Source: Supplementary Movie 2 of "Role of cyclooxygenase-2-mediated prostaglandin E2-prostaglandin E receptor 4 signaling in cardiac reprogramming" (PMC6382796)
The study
The authors try to convert mouse fibroblasts directly into cardiomyocyte-like cells with retroviruses carrying the cardiac transcription factors Gata4, Hand2, Mef2c and Tbx5 (GHMT). They screen small molecules and test how diclofenac, an anti-inflammatory drug, affects this process.

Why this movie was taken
It belongs to the tests of functional properties of the treated cells. Postnatal mouse tail-tip fibroblasts were given GHMT plus diclofenac (10 µM in the methods) and cultured for 6 weeks. It is a single grey transmitted-light view that looks like phase contrast, with no fluorescent marker shown. The methods describe such observations with a ×20 phase-contrast lens on a Keyence BZ-9000 at 37 °C and 5% CO2. No untreated or GHMT-only control is shown alongside. The file has 142 frames; the frame interval, real duration and scale are not given, and no clock or scale bar is seen in the first and last frames.

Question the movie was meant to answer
Do any cells in this culture contract spontaneously, and if so, where in the field and with what rhythm?

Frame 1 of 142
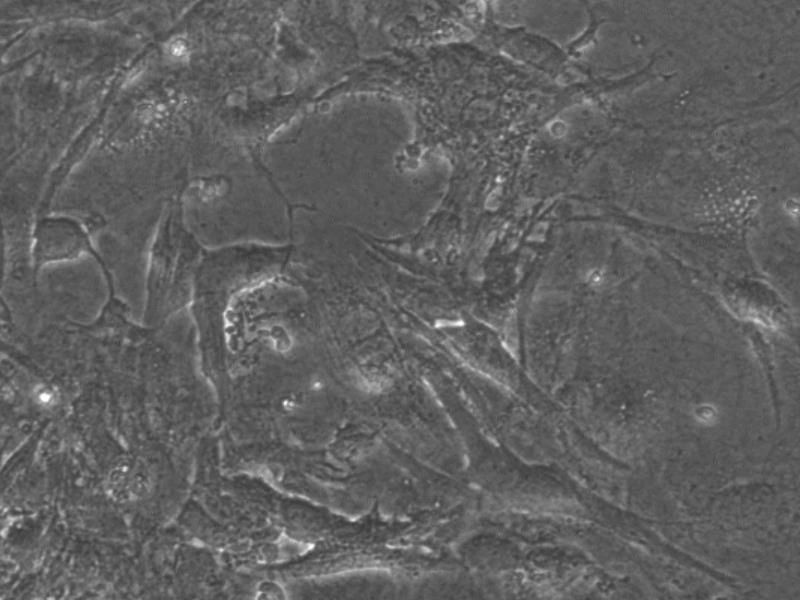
Tail-tip fibroblasts carrying GHMT for six weeks form a mixed population here, in which any cell that has built a working contractile system should reveal itself by beating. Gata4, Hand2, Mef2c and Tbx5 are known to switch on sarcomere, ion-channel and calcium-handling genes, but usually only a minority of cells convert fully. In a beating cardiomyocyte, spontaneous depolarization opens L-type calcium channels, the sarcoplasmic reticulum releases more calcium, and myosin pulls on actin until the calcium is pumped away and the cell relaxes. Diclofenac is thought to help postnatal fibroblasts by damping COX-2/prostaglandin and inflammatory signalling that holds them in a fibroblast state, although this movie has no control to test that.

At this moment the cells form an uneven, overlapping sheet. Broad, thin cells with granules, probably vesicles or lipid around the nucleus, lie beside elongated, strap-like cells bundled diagonally through the centre, and thin processes border cell-free gaps. The strap-like cells could be cardiomyocyte-like or simply aligned, stress-fibre-rich fibroblasts; phase contrast resolves no clear striations. One still cannot show contraction. The test is whether a patch shortens and recoils repeatedly, and whether neighbours pull actively or are merely dragged.

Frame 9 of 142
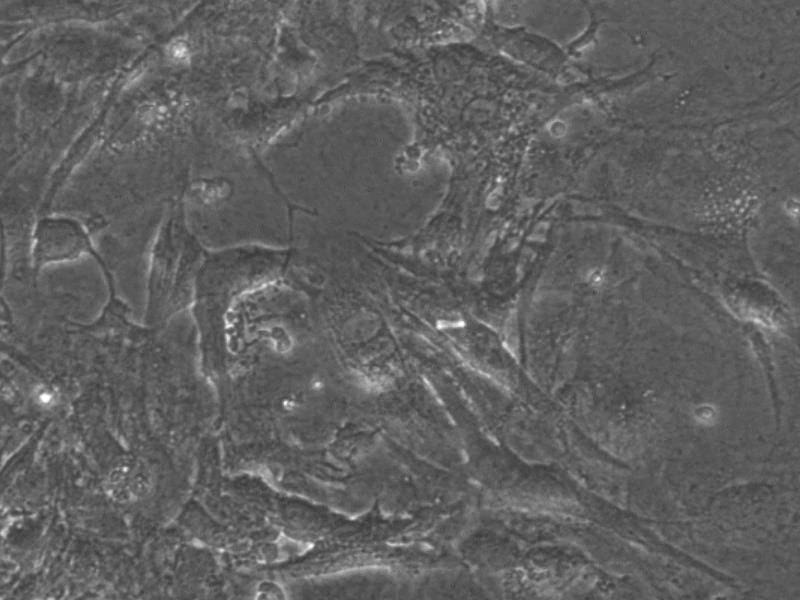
The granular cell makes a modest contraction late in this interval. From about frame 7 to 9 its oval outline, probably the nucleus, becomes clearer while the bundle, its lower tip and the thin sheet's folds are drawn toward it, and tissue beyond the large gap is drawn toward it from the other side. Motion that converges on one cell from two sides marks a source of force and not a stage shift. A quick pull like this fits a calcium transient triggering myosin against anchored actin, although phase contrast cannot show calcium.

It is not the only active cell. A small cell at the edge of the field, beyond the gap, shortens by about 3% in area around frame 6 and has relaxed by frame 9, too early to be dragged by the granular cell. The bundle's refractile bar slides toward the lower tip until frame 6 and then back toward the bundle's upper end, where a streaked cell bordering the gap begins to shorten. Several cells therefore probably carry their own contractile machinery. One event each is not yet a rhythm, and an isolated stress-fibre twitch remains possible.

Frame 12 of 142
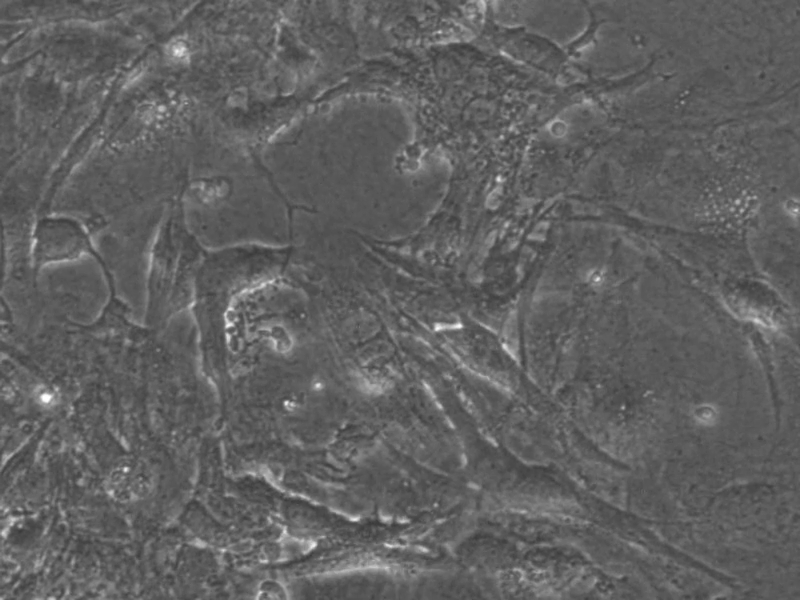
A second, stronger contraction begins in the strip of cell lying just beneath the thin sheet's free edge. Between frames 10 and 12 the strip shortens by about 6% in area, tissue on both sides slides toward it, and the sheet's edge is pulled down to it, so the pointed notch becomes shallower. Myosin tension passed through adhesions would drag the sheet this way. The sheet itself looks loaded here, since it is pulled toward a source outside its own edge.

Meanwhile the granular cell has already let go, and the streaked cell at the bundle's upper end peaks at frame 10 and relaxes, which lets the refractile bar slide back toward the lower tip. The lower tip stays drawn in. Three neighbours thus contract a few frames apart, so they are probably separate sources and not one unit pulling and releasing. Cells well to either side move with the pull but hardly shorten themselves, as passive neighbours would. Whether each source repeats is still open.

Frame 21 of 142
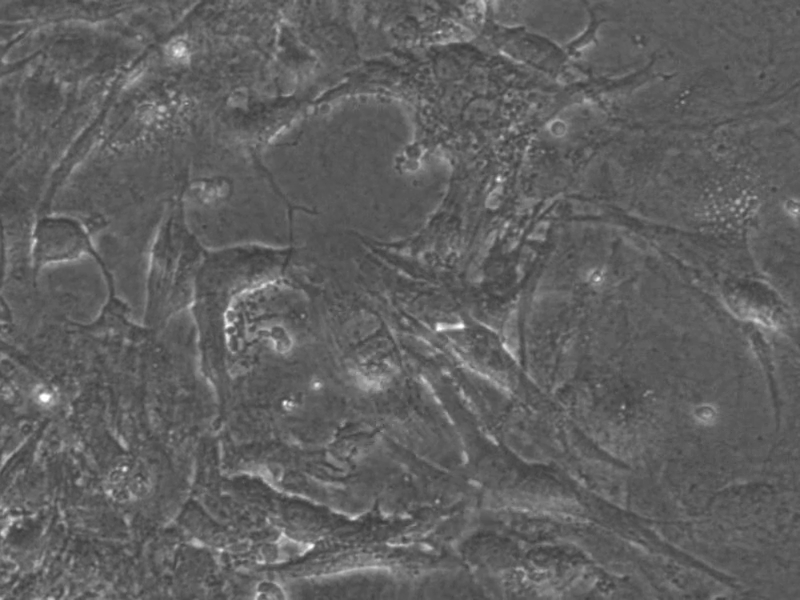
The granular cell contracts again at the end of this interval, its second beat. First the strip beneath the sheet's edge relaxes: by about frame 15 its neighbours have slid back and the edge notch is pointed again. Then the far-edge cell and the streaked cell at the bundle's upper end each make a second short contraction near frame 17 and let go. From frame 19 to 21 the granular cell shortens by about 5% in area, drawing the sheet's folds, the bundle and its lower tip toward it, so the notch is pulled up as well as released.

Return to the same shape, twice, in four separate places fits cycles of myosin tension and recoil, probably driven by calcium, far better than crawling. The sheet now appears to lie between two sources: the granular cell draws it up, and the strip below draws its edge the other way. A pointed notch therefore need not mean that everything is at rest. Two beats per cell do not yet give a rhythm.

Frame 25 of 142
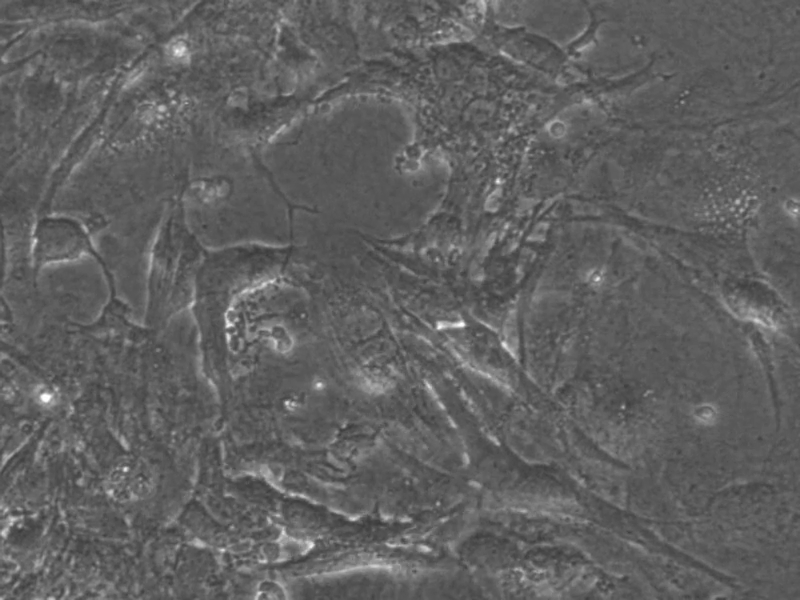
The granular cell relaxes while its neighbours take over. By frame 24 it has recoiled, and its oval outline, clear during the pull, becomes less distinct. Around frame 23 the finely lined part of the thin sheet next to it shortens by about 5% in area, and the two small bright bodies drift toward the granular cell and sheet by frame 25. This patch could be the far end of the granular cell or a coupled neighbour, since no cell border between them is resolved.

At frame 25 two further contractions are under way. The streaked cell at the bundle's upper end is at its third peak, and the strip beneath the sheet's edge has started to shorten, so the notch is beginning to flatten. Force therefore passes from cell to cell within a few frames, but the order differs from the first round, when the granular cell and the lined patch pulled almost together. That argues for several pacemakers with loose coupling. Phase contrast still cannot show calcium or identify sarcomeres.

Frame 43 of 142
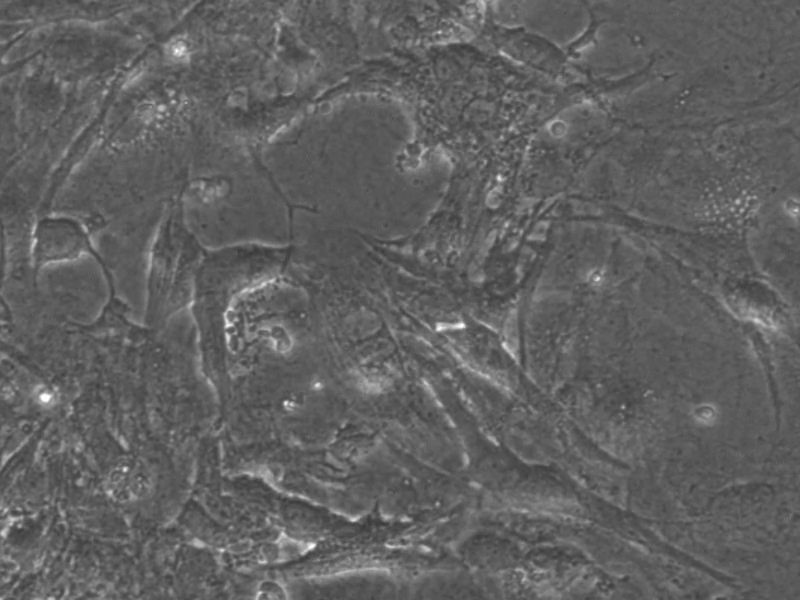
The strip beneath the sheet's edge beats twice here, giving the first sign of a rhythm. It peaks at frames 26 to 27, when the notch is shallow and tissue on both sides is drawn in, and has recoiled by about frame 29. It then rests until it shortens again around frame 41 and is nearly released at frame 43. With the beat at frame 12, that makes three spaced about 14 frames apart.

The granular cell and the lined sheet patch rest from about frame 29 to 36, then make a joint, weaker pull around frames 38 to 40 that carries the sheet's folds toward the granular cell. The bundle's lower tip slides outward during the quiet period and is drawn back in with that pull, so outward is probably its unloaded position. The streaked cell at the bundle's upper end keeps a faster pace, peaking near 25, 34 and 41, and the far-edge cell beats once near 31. Different paces in neighbouring cells suggest spontaneous pacemaking in each, perhaps with few gap junctions between them.

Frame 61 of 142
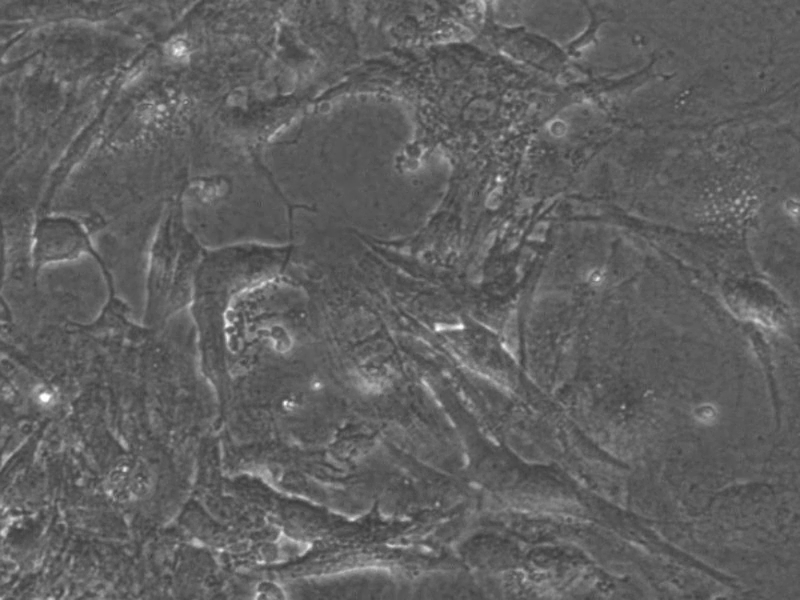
A strong burst of contraction crosses the patch in mid-interval, and the cells are back at rest by frame 61. Around frame 49 the strip beneath the sheet's edge and the lined sheet patch shorten together by 5 to 7% in area, drawing the two small bright bodies and the granular cell's bright zone toward the patch and flattening the notch. The granular cell is stretched at that moment, then contracts itself by frame 52, pulling the bright zone, folds and bundle back.

The three-frame delay could be a contraction travelling through one cell or passed to a coupled neighbour. The rebound of a stretched cell may add to it. The strip's interval since frame 41 is only about 8 frames, so its beat is recurrent but not even.

The streaked cell at the bundle's upper end peaks near 48 and 56, and the far-edge cell near 45 and 57, so each keeps its own timing. From about frame 58 to 61 the granular cell, sheet and strip hold nearly still.

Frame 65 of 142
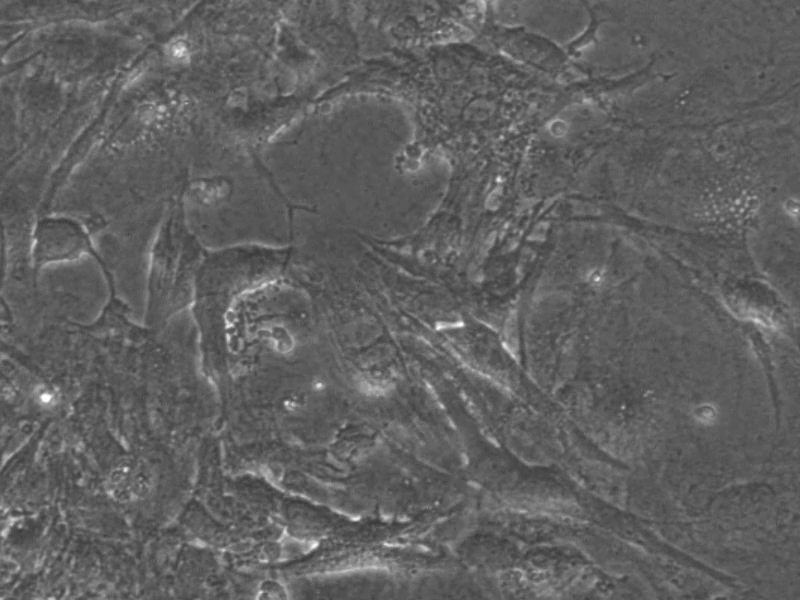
The strip beneath the sheet's edge and the lined sheet patch contract together again, each by about 5% in area. The patch peaks at frame 64, when the two small bright bodies and the granular cell's bright zone have moved toward it, and the strip peaks at frame 65, with the notch shallower and tissue on both sides drawn in. Myosin pulling in both places, with adhesions carrying the force between them, would account for the joint strain.

The granular cell's oval region is stretched at frames 63 to 64, so it is loaded here by its neighbours and does not lead this pull. The fine straight lines along its side may be fibres or folds drawn taut by that load. The streaked cell at the bundle's upper end makes a small beat of its own around frame 63.

The pairing of strip and patch resembles frame 49, about 16 frames earlier, while their separation at frames 23 and 27 shows that they are not locked together. Recoil is not yet visible.

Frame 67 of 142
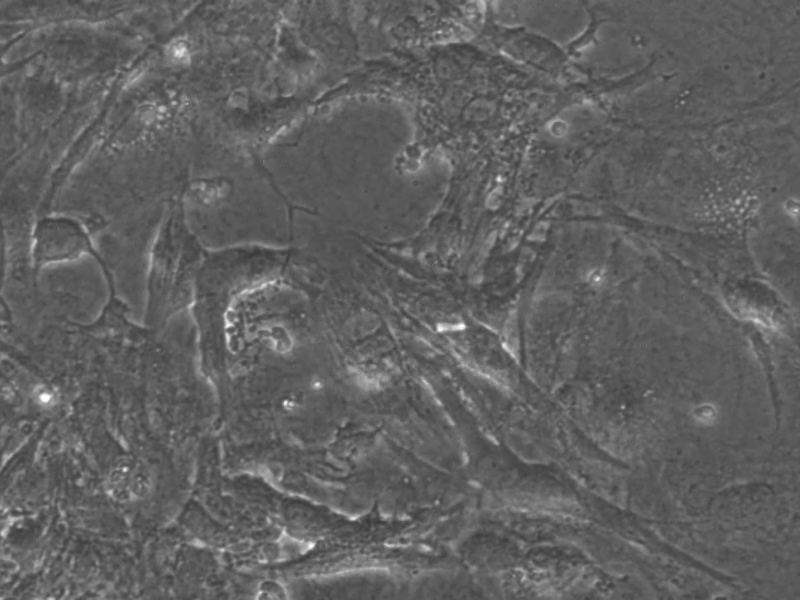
The load passes from the strip and sheet to the granular cell. Between frames 65 and 67 the strip beneath the sheet's edge and the lined sheet patch let go, and the notch becomes pointed. In the same frames the granular cell shortens by nearly 5% in area, its oval outline sharpens, and its bright zone, the bundle and the sheet's folds are drawn toward the oval. The fast return of the sheet is therefore probably recoil and a fresh pull together, with calcium being cleared in one place while it rises in another.

The granular cell follows the patch by about four frames, close to the three-frame delay at frames 49 to 52. That repeat favours a contraction that travels, either along one cell or between two coupled ones, although rebound after stretching could add to it. The two small bright bodies slip back as the patch relaxes. The movement of the bundle's refractile bar mixes this pull with that of the streaked cell beyond it, so it is a poor guide to either.

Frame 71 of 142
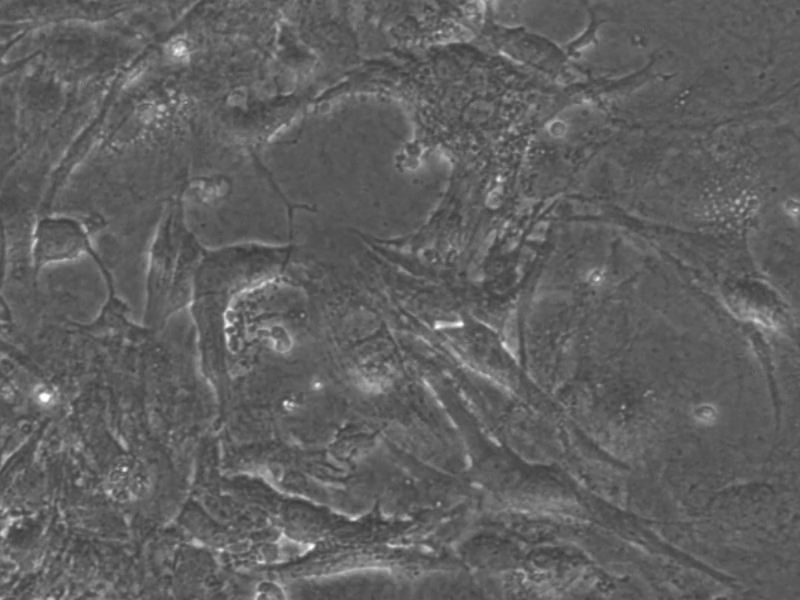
The granular cell completes its beat and relaxes. Its contraction peaks at about frame 68, with the oval outline clear, and by frame 71 the cell has lengthened again, the outline has faded and the bright zone has returned. The bundle's lower tip, no longer pulled, slides outward, which fits passive recoil of the bundle more simply than a pull from beyond its tip.

Two other cells act on their own schedule. The far-edge cell shortens by about 3% in area around frames 70 to 71. From frame 69 the refractile bar slides toward the bundle's upper end, where the streaked cell bordering the gap is about to shorten again. The strip beneath the sheet's edge is at rest, so the notch stays pointed and the two small bright bodies stay put.

A clear oval goes with contraction of the granular cell here, as at frames 21 and 53. Its thickening during shortening would sharpen the phase contrast of the nucleus.

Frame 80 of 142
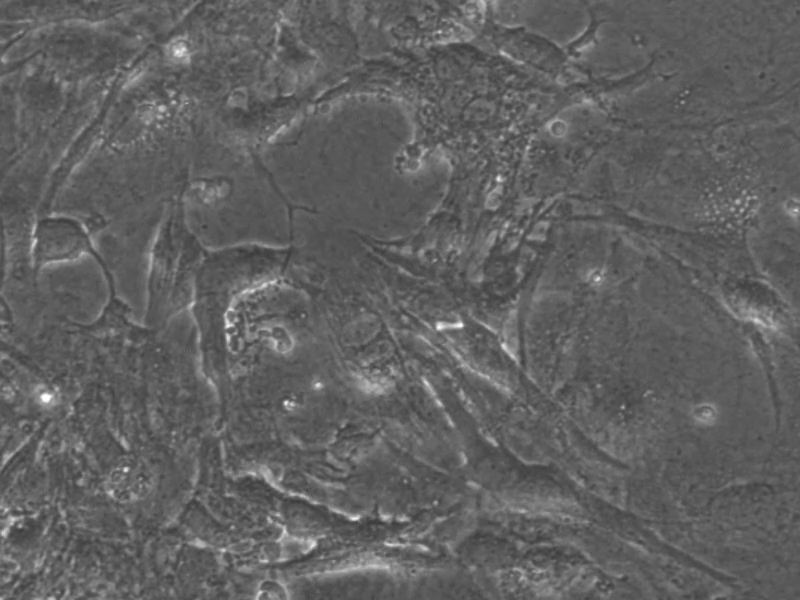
The patch rests, then begins another strong beat at the end of this interval. The streaked cell at the bundle's upper end contracts at frames 72 to 73 and releases, and the far-edge cell relaxes from its beat. The granular cell, sheet and strip then hold almost steady until about frame 77, while the bundle's lower tip eases back from its outward position.

From frame 78 the tip is drawn in sharply, and by frame 80 the strip beneath the sheet's edge has shortened by about 5% in area, the lined sheet patch by over 3%, and the notch is shallower. The granular cell shortens only weakly, around frame 79, when its oval outline is clear. Force from the strip reaches tissue on both sides, so this event is not local to the granular cell.

The strip's last beat was near frame 65, so the interval is about 16 frames, against 8 to 16 before. The beat recurs with an uneven spacing.

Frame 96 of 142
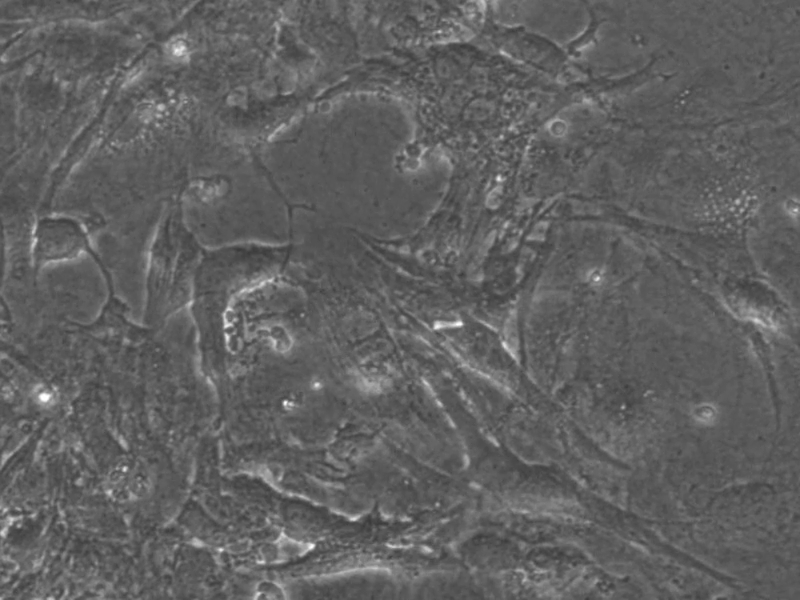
The strip beneath the sheet's edge beats twice, with full recovery between. Its contraction peaks at frames 80 to 81 and is over by about 84; a smaller one peaks near frame 93 and is over by about 95. Both flatten the notch and draw in tissue from the sides. About 12 frames separate them.

The lined sheet patch shortens around frame 88 without the strip, and the granular cell follows at about frame 92, with its oval outline clear and the folds and bundle pulled toward it. This is again a delay of about four frames, which supports a contraction passing from the patch to the granular cell. The strip's second beat happens to overlap the granular cell's, so the sheet is pulled from both ends.

The streaked cell at the bundle's upper end peaks near 81 and 88, and the far-edge cell beats near 82 and has begun another at 96. The bundle's tip moves out between pulls and in during them. No cell stays contracted, so sustained tension is not needed to explain these movements.

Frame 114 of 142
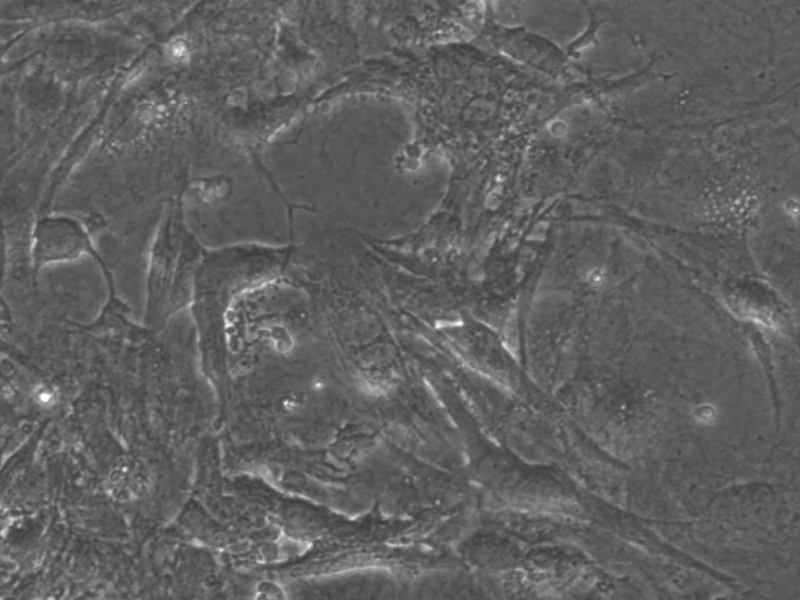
The strip beneath the sheet's edge beats once, then nearly fails to beat. It shortens by about 4.5% in area around frames 102 to 103, flattening the notch, and shows only a faint twitch near frame 112, when the next beat would be due by its recent pace. A weak calcium release or a failed impulse could explain this; neither can be seen.

The lined sheet patch keeps going, peaking at frames 103 and 113, and the granular cell follows its first beat at about 106. The patch at 113 again pulls the bright zone toward it and stretches the granular cell. The streaked cell at the bundle's upper end peaks near 99 and 108, with a weaker beat near 114, and the far-edge cell beats near 97 and 110.

The refractile bar swings between two positions about every six frames. It lies between the granular cell and the streaked cell, so it probably sums their pulls and its six-frame swing need not be any one cell's beat. Cells a little way off move with these pulls but do not shorten themselves.

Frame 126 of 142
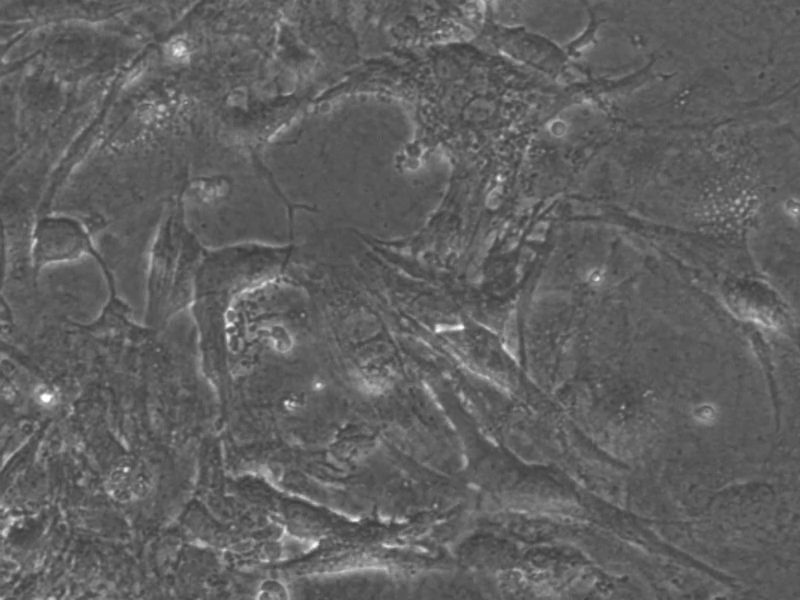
The strip beneath the sheet's edge makes its strongest beat after a long pause. Apart from the faint twitch near frame 112 it has not contracted since about frame 103. Between frames 124 and 126 it shortens by nearly 7% in area, flattening the notch, shifting the sheet's edge away from the granular cell and drawing in tissue from both sides. A longer rest lets calcium stores refill in heart muscle, which could strengthen the next beat, but the movie does not show calcium and one case cannot test this.

Before that, the granular cell contracts around frame 117, about four frames after the lined patch, with its oval outline clear and the folds drawn toward it. The far-edge cell beats near 120 and the streaked cell at the bundle's upper end near 121. The bundle's tip slides out by frame 123 while nothing pulls on it and is drawn in at 125 to 126. The oval is less distinct at frame 126 because the granular cell is relaxed, not because it is pulling.

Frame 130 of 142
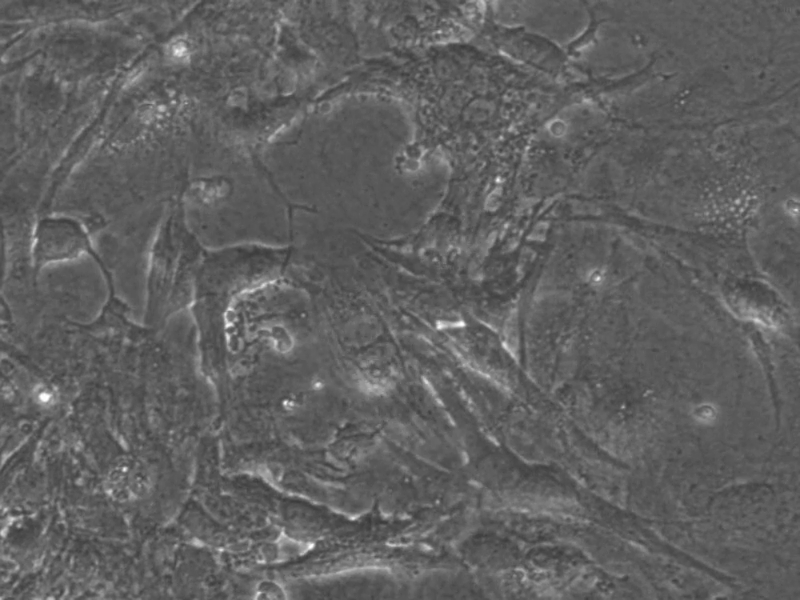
The strip relaxes while the lined sheet patch contracts. The strip beneath the sheet's edge lets go from frame 127, and by frames 128 to 129 the notch is pointed again and the neighbouring tissue has slid back. Calcium clearance, myosin release and recoil of stretched adhesions would explain this abrupt return.

The lined patch peaks at frames 128 to 129, shortening by over 6% in area. It draws the two small bright bodies and the granular cell's bright zone toward itself and is still partly contracted at frame 130. The granular cell is slightly stretched meanwhile. Patch and strip thus overlap but peak about three frames apart, unlike their joint beats near frames 49 and 64, which again points to separate sources.

The bundle's refractile bar moves toward its upper end between frames 129 and 130. The streaked cell there is shortening at that moment, so the late bar movement is probably a fresh pull and not a slow recoil of the bundle. The far-edge cell also starts a beat.

